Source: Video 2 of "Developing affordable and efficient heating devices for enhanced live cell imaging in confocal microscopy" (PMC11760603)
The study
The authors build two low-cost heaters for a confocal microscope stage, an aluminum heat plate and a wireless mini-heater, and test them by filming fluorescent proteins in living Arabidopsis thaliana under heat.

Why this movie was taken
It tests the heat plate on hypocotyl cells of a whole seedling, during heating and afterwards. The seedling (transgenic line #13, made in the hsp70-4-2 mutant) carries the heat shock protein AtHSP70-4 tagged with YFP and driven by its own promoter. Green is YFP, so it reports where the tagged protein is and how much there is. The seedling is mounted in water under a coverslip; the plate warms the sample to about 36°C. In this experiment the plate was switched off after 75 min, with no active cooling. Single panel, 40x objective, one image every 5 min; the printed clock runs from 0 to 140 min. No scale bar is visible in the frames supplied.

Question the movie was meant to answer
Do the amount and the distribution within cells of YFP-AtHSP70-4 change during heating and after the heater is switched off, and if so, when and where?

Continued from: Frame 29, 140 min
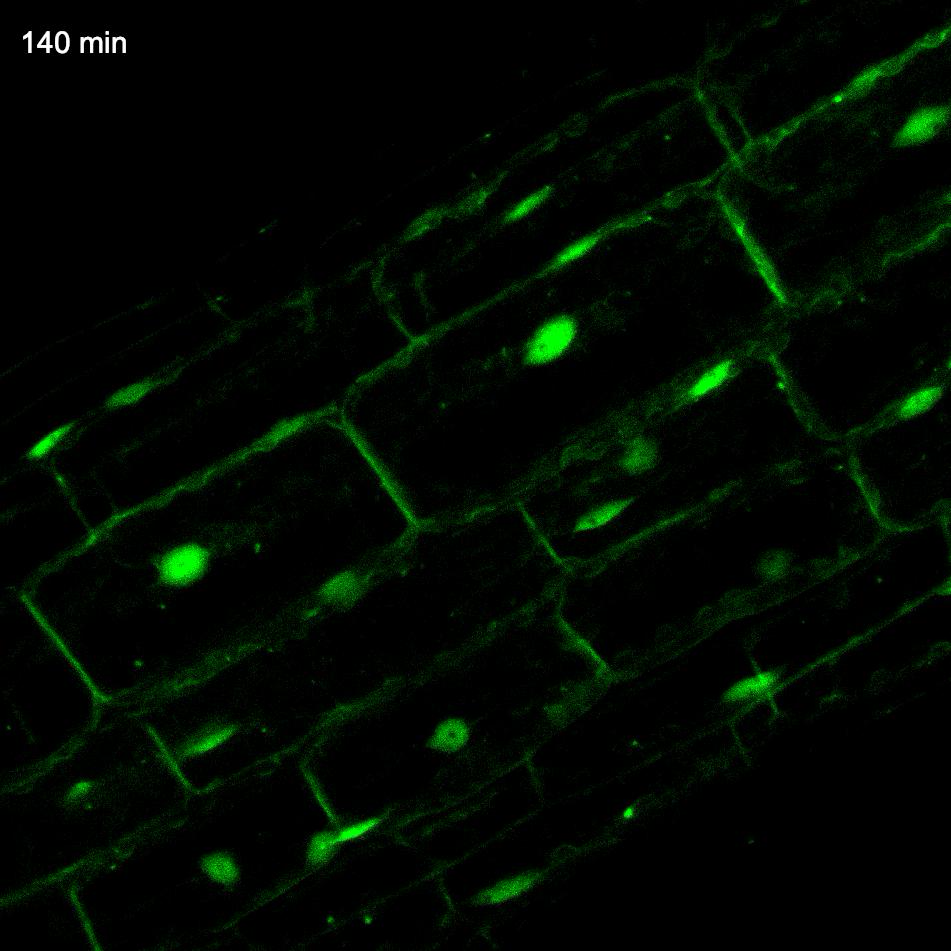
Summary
AtHSP70-4 is an ATP-driven chaperone that binds unfolded proteins in cytosol and nucleus. In plants generally, heat is thought to draw HSP70 onto damaged proteins, freeing heat shock factors to switch on chaperone genes. These highly vacuolate hypocotyl cells begin with a modest YFP-AtHSP70-4 pool in thin peripheral cytoplasm and nuclei (0 min). Both compartments start to gain signal by 15-20 min. Nuclei then gain most clearly, to 40 min, while cytoplasm stays nearly flat until about 60 min, so import may add to synthesis. Both are stronger at 75 min. After the plate is switched off the cells do not simply retain the protein: cytoplasm keeps brightening to about 120-125 min, then holds at roughly 20-40% above the 75 min level and three times the starting level. Large nuclei reach the top of the recorded range, so their late changes are hidden. Delayed synthesis, late YFP maturation and slow turnover could all contribute. Nuclei keep moving and reshaping, so the cells remain active.

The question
Mostly answered for amount, partly for distribution. YFP-AtHSP70-4 increases during heating: 0, 40 and 75 min show brighter nuclei, and 75 min also shows stronger cytoplasm. It continues to increase after switch-off: cytoplasm rises through 90 and 110 min and is at a plateau by 140 min. Distribution shifts toward nuclei by about 40 min, then cytoplasm catches up; no net export is seen in 65 min of recovery. A late rise fits other seedlings, in which an HSP17.6 promoter reporter peaked after a one-hour 37°C treatment had ended (PMC9012957). One focal plane, focus drift, near-saturated nuclei and no unheated control limit timing and attribution to heat. Synthesis, import and YFP maturation cannot be separated. Cooling was passive, sample temperature is not shown, and YFP generally brightens as it cools, so part of the late rise could be optical.

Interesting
1. Isolated puncta are at most about five per frame through 80 min, jump to 15-18 at 85-90 min, reach about 30 at 110 min and fall to 14 at 140 min. They could be chaperone-rich condensates handling aggregates after heating, as plant heat shock granules are reported to contain HSP70 (PMC7396158), or autofluorescent organelles. They are far sparser than the eEF1Bβ1 foci filling hypocotyl cells by 25 min in the same study's 42°C film. The increase is fairly certain, its identity low. Test with spectral imaging, untagged seedlings, and HSP101 or stress-granule markers.

2. A rounded lower nucleus has a dark centre at 75 and 140 min, and the central nucleus keeps a small dark spot in every frame from 65 to 140 min, even as it turns. This suggests that a stable compartment, probably the nucleolus, excludes most of the fusion. In heated human cells HSP70 accumulates in nucleoli (PMC9113944), so exclusion would be informative. Moderate confidence for these nuclei, low in general, since other gaps come and go. Test with a fibrillarin marker and z-stacks.

3. The large cell's nucleus travels to a side wall near one end by 40 min, then returns inward by 75-90 min and rounds up. Movement is certain; a heat response is speculative. It could be ordinary actin-myosin transport. Test with unheated controls, a nuclear marker and actin inhibitors.

